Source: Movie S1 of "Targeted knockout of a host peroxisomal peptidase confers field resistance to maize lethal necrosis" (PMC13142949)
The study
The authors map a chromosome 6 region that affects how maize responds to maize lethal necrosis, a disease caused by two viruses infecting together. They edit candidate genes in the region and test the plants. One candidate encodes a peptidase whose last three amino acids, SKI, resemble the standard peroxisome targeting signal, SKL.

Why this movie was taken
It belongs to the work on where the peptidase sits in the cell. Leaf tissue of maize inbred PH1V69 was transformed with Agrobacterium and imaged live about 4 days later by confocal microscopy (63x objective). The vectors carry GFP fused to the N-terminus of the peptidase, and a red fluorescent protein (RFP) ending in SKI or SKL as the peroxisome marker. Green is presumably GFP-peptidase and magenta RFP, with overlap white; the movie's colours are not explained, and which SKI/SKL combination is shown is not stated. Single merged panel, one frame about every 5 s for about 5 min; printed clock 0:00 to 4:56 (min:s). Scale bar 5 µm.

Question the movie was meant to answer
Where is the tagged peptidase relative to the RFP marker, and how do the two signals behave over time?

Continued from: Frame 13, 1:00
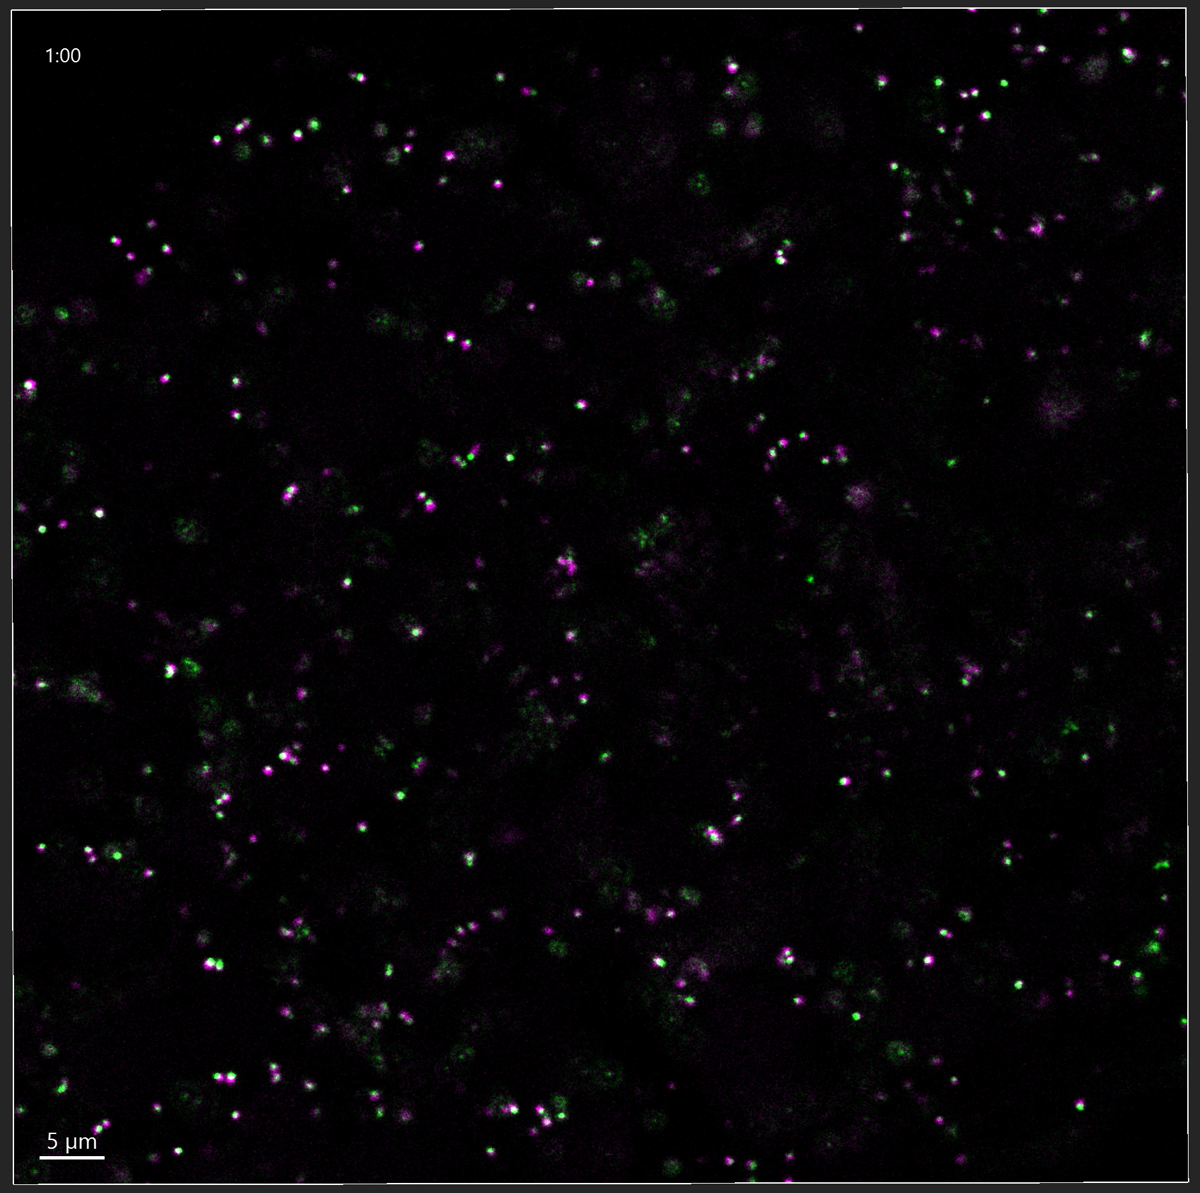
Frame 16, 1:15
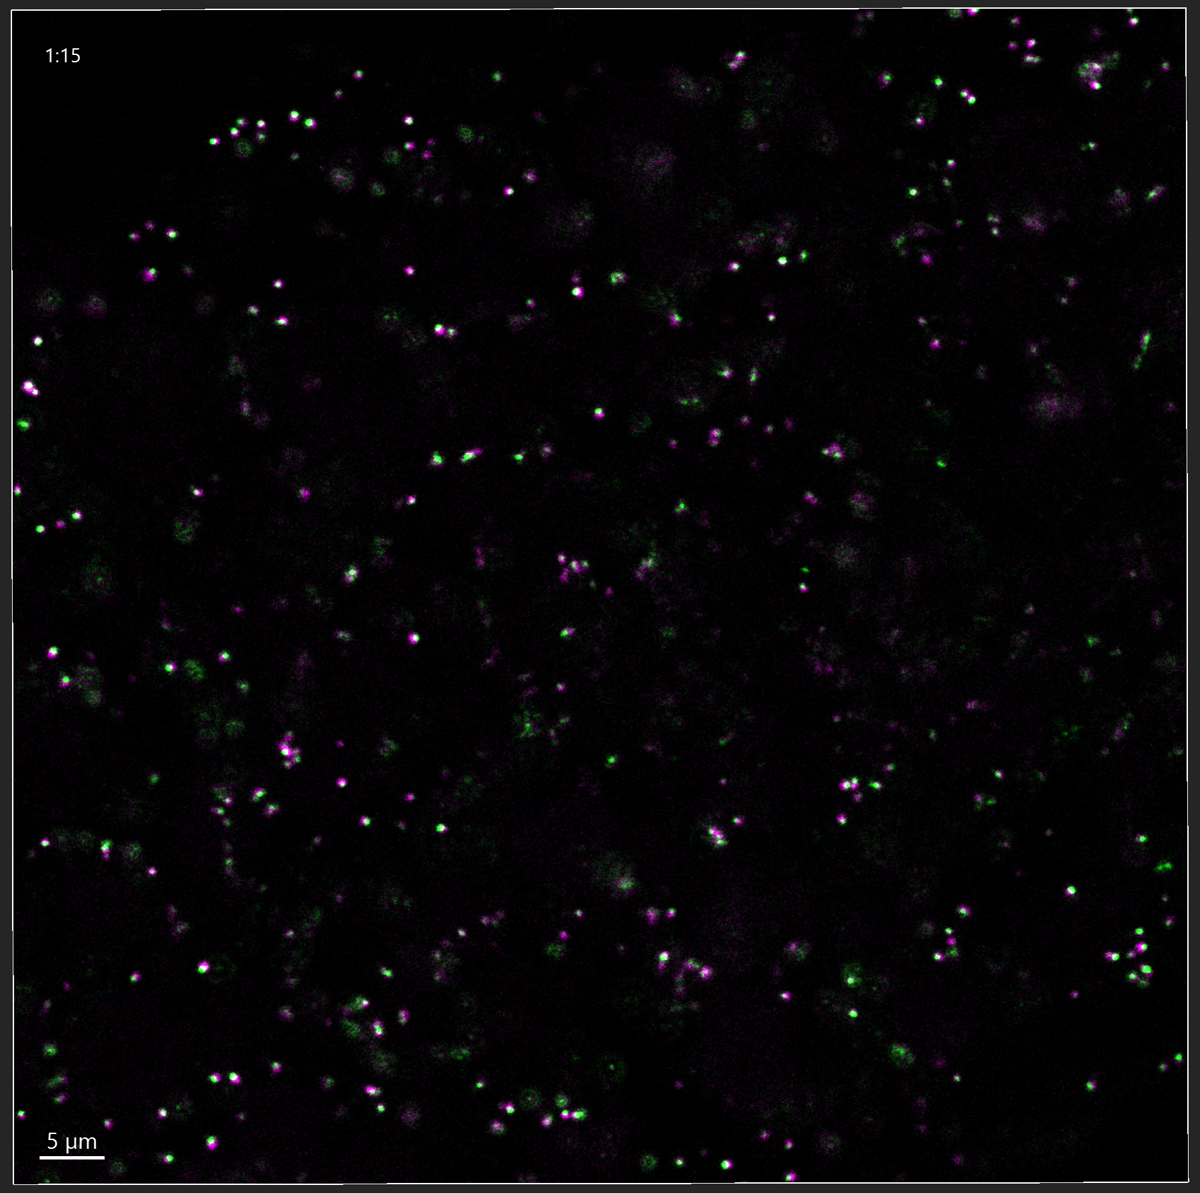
Peroxisomes keep regrouping locally. In the left half of the tissue, several double-labelled organelles form a short slanting line at 1:05, then gather into a tight knot about 2 µm across by 1:15, leaving another nearby. Converging actin strands, trapping in a pocket of cytoplasm or tethering to an unlabelled organelle could cause this. Individual bodies remain distinguishable, so fusion is not shown.

Below, two touching peroxisomes part to about 1.3 µm by 1:05 and hold until 1:10. At 1:15 only the left one is sharp, with a faint GFP halo where its GFP-rich partner sat, so the partner probably left focus.

One almost stationary double-labelled body looks GFP-rich at 1:00 but RFP-rich by 1:05, too fast for new import. Rotation of touching organelles, replacement, or the two channels focusing at different depths is likelier. I should therefore soften my uneven-loading claim: a single plane cannot establish cargo ratios. GFP-peptidase still accompanies the marker on most sharp puncta.

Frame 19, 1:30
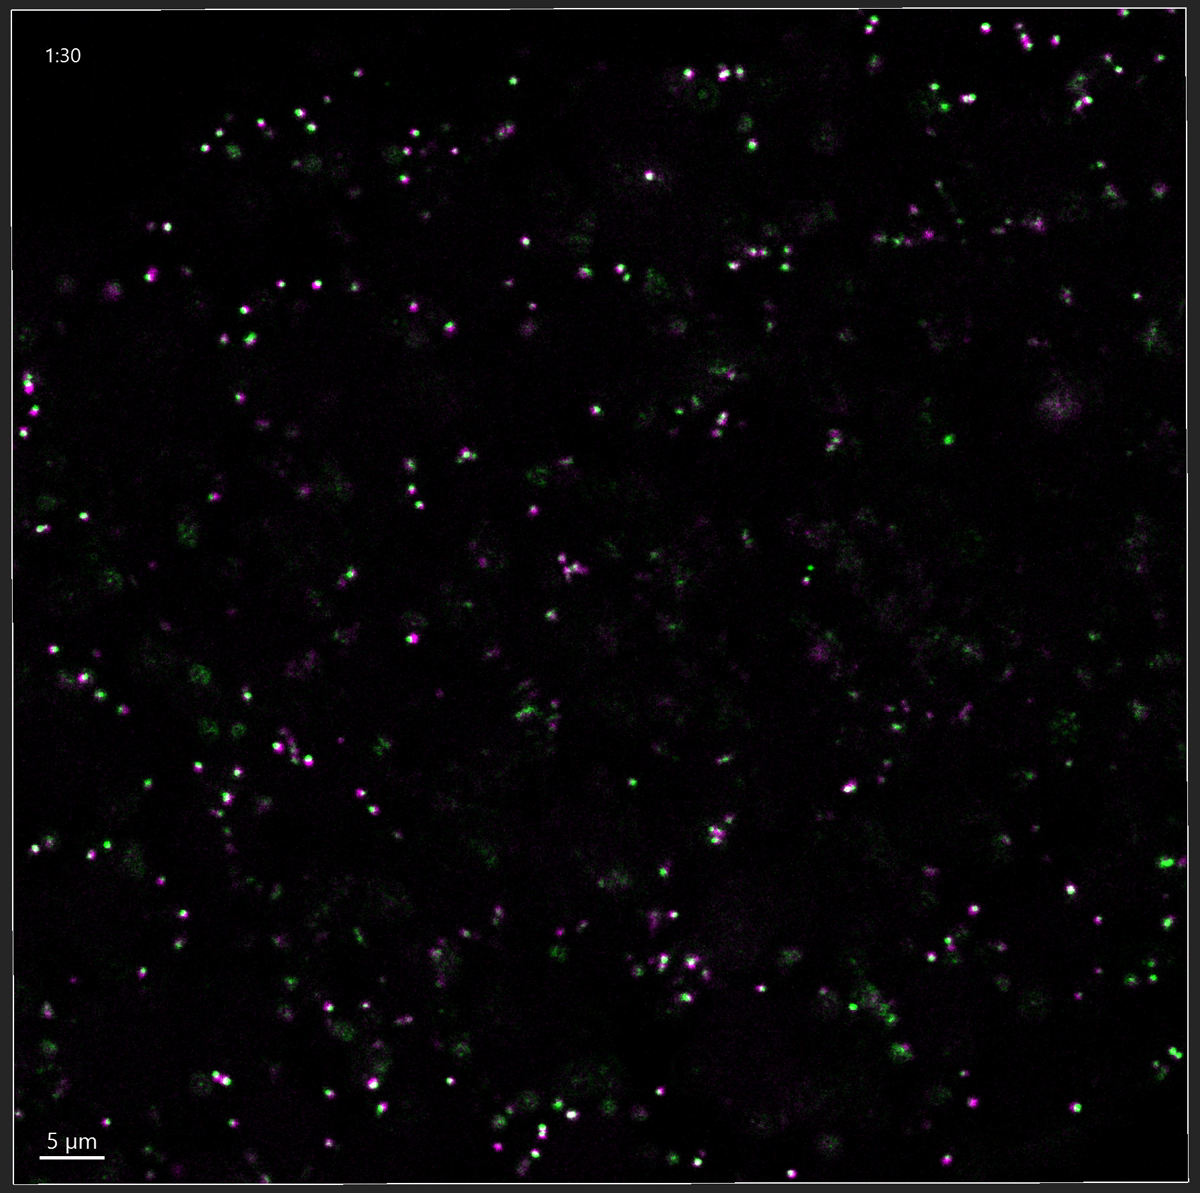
Peroxisome gatherings remain temporary, and their members keep both proteins as they rearrange. The knot in the left half of the tissue loosens from 1:20. By 1:25, two double-labelled members are about 2.5 µm apart, with fainter ones between, and they stay so to 1:30. This argues against fusion or firm tethering of the whole group.

Just below, two double-labelled peroxisomes close from about 3.5 to 1.6 µm, mostly in the first and last intervals. Farther down, a pair holds at about 1.5 µm until 1:20, then one partner moves almost into contact with the other by 1:25. Such separate, uneven steps fit intermittent actin-myosin transport better than shared flow, though cytoplasmic jostling could contribute.

Nearer the tissue centre, a GFP-dominated punctum travels roughly 2.7 µm by 1:25, then nearly stops. A weak RFP signal accompanies it throughout and becomes clearer once it stops, too quickly for import and more likely a change of focus. It is therefore probably a peroxisome that is bright in GFP and dim in marker.

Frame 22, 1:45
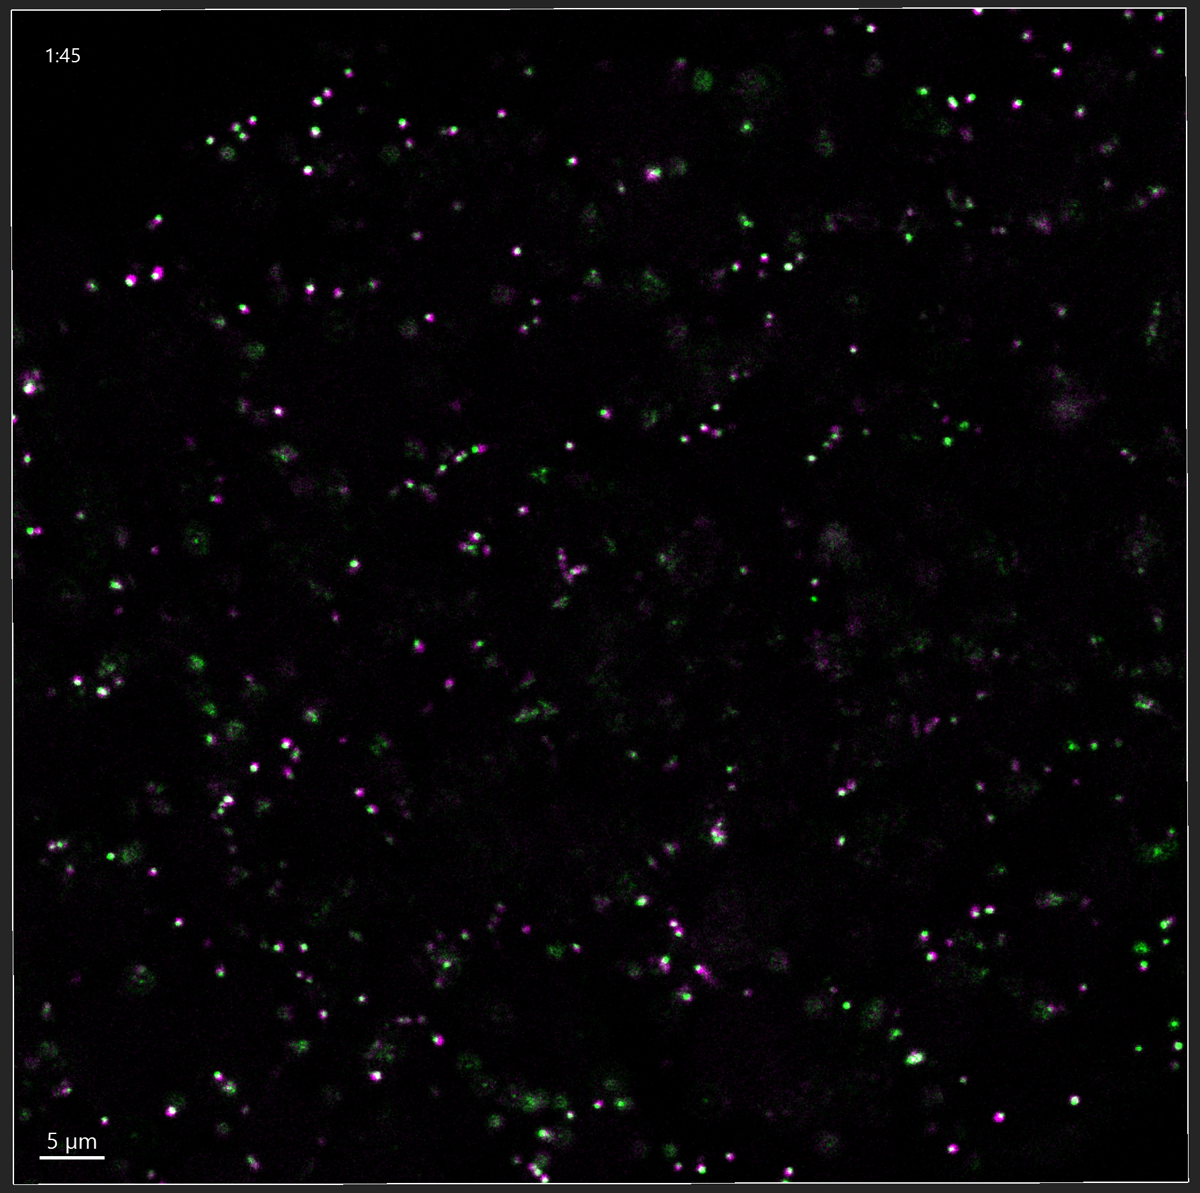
Peroxisomes are being strung into a new line. In the left half of the tissue, a short stack of three and a nearby pair, all mostly double-labelled, start rearranging by 1:35. By 1:40 several puncta lie in a slanting row, which spaces out to about 6 µm long at 1:45. Alignment within 15 s suggests a shared actin bundle or thin cytoplasmic strand, though which member came from where is uncertain. Just below, an elongated cluster comes into view by 1:35 and resolves into a compact group by 1:45, so local gathering continues without evidence of fusion.

Near the upper-left edge, an RFP-dominated blur shifts just over 1 µm and, if it is the same body, sharpens by 1:45 into a punctum with both proteins. Its double-labelled neighbour barely moves. This supports my caution that focus can distort apparent cargo ratios.

The GFP-rich punctum that had travelled and stopped stays put only until 1:35, with RFP visible. By 1:40 its site is empty, and the nearest similar punctum lies about 1.6 µm away beside a blurred one, so its pause probably lasted 10-15 s.

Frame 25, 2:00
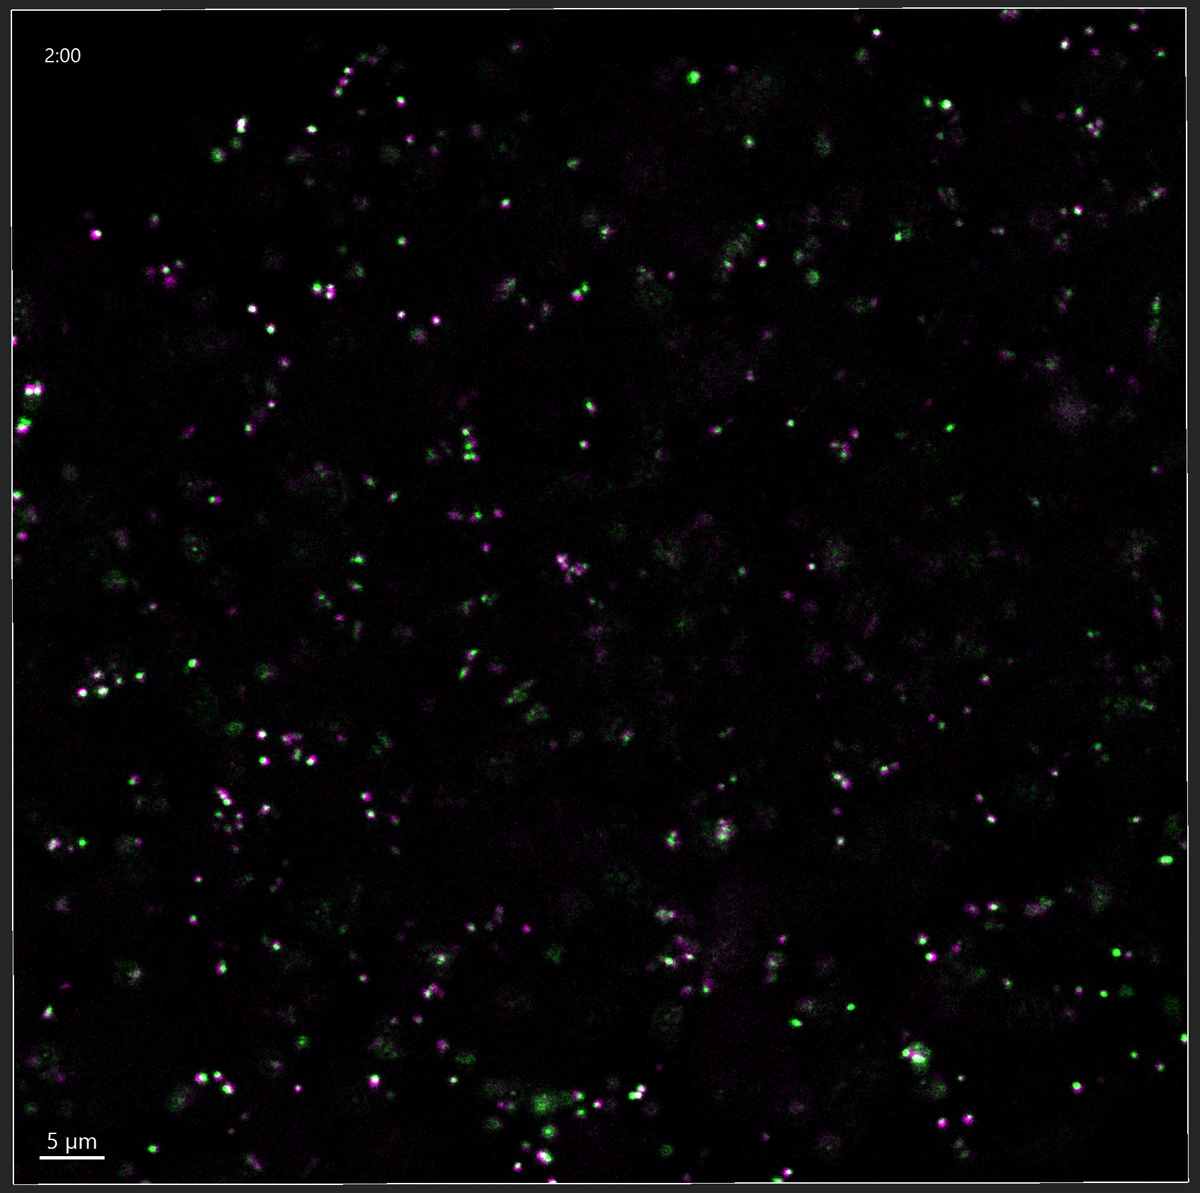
The line of peroxisomes proves as temporary as the earlier knots. By 1:50 the slanting row in the left half of the tissue is contracting. It is a compact cluster at 1:55, and by 2:00 three or four puncta stand in an upright stack only about 2 µm long. Just below, the compact group shifts about 2 µm toward the stack and opens into a short row. If these are the same organelles, one fixed actin track explains this poorly; a moving cytoplasmic strand or switching between filaments is likelier.

Not everything reorganises at this pace. Toward the tissue's upper-left edge, an arc of mostly double-labelled peroxisomes about 9 µm long is visible by 1:55 and barely changes by 2:00, perhaps held along cytoplasm or around an unlabelled structure. An RFP-rich group near the centre also stays put, suggesting local anchoring.

GFP-peptidase stays with the marker: nearly all of the brightest GFP puncta have RFP within 0.5 µm, so bright bodies with one signal alone are rare.

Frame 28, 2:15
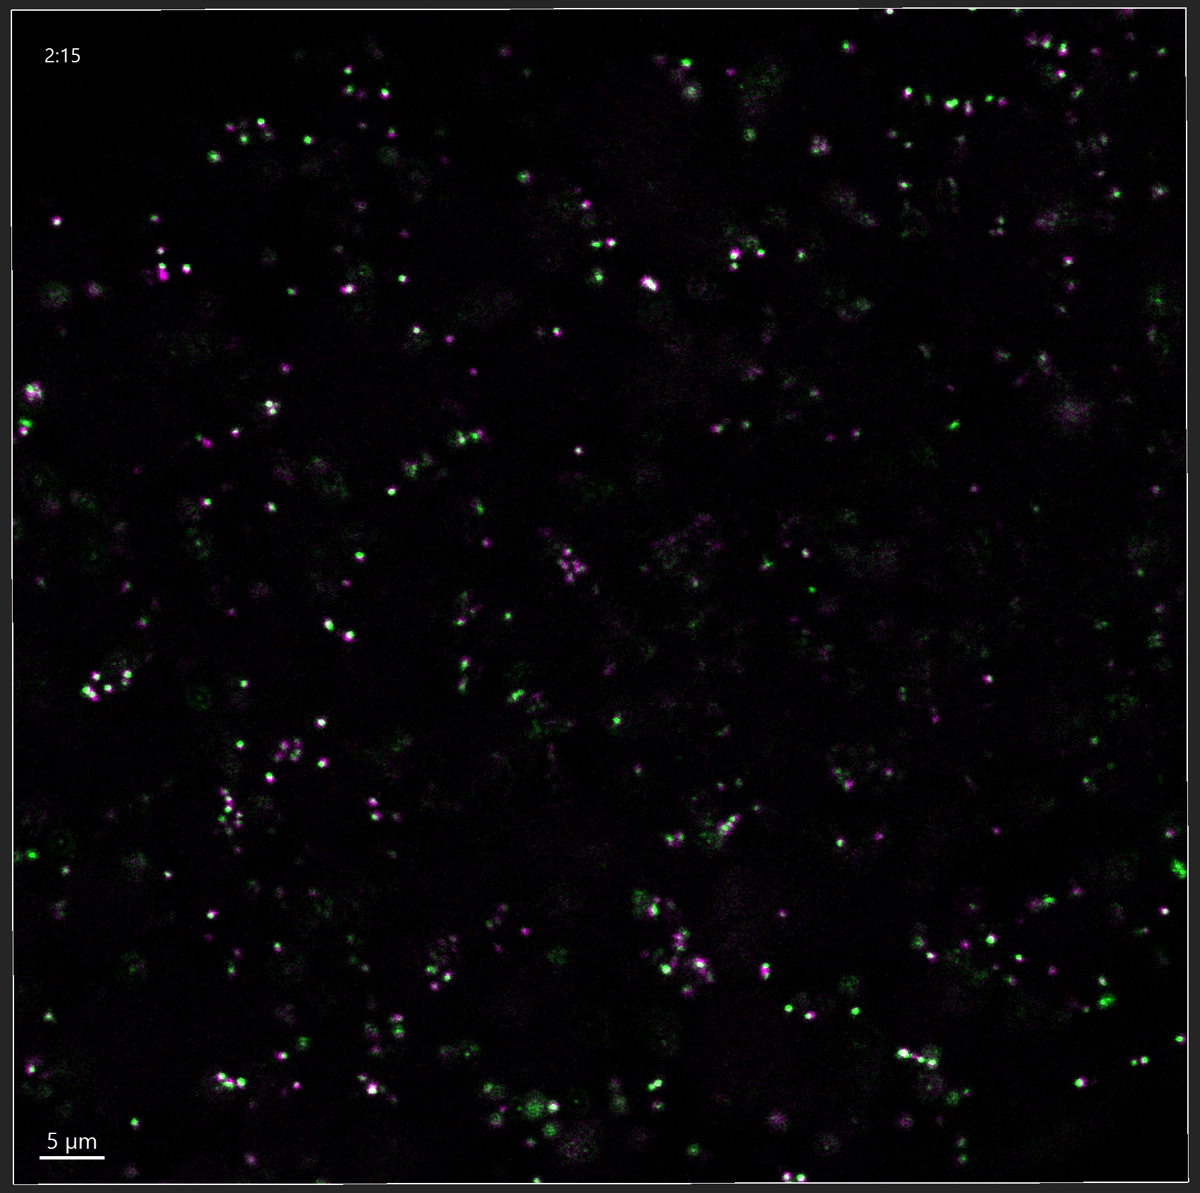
Peroxisomes in the arc that I thought might be held in place disperse or regroup, which weakens that reading. One upper member is no longer seen by 2:05. The top one probably sets off: a double-labelled punctum appears about 1.9 µm from its empty place at 2:10 and a further 2 µm along at 2:15. If identities hold, that is about 0.4 µm/s over two steps in roughly one direction, a short myosin-driven run, while a nearby double-labelled pair shifts much less.

Lower down, three double-labelled organelles gather from 2:05 and form a tight trio about 1 µm across at 2:15, still individually distinguishable. The nearby upright stack becomes a blurred cluster and then a short horizontal row, again suggesting moving strands or changing actin contacts.

The RFP-rich group near the centre stays put while its members rearrange. This fits loose confinement, perhaps in a cytoplasmic pocket, better than rigid attachment.

A GFP-rich body beside the pair is gone by 2:10, having joined it, moved or left focus. GFP-peptidase and marker still accompany each other in most sharp puncta, with no diffuse signal building up.

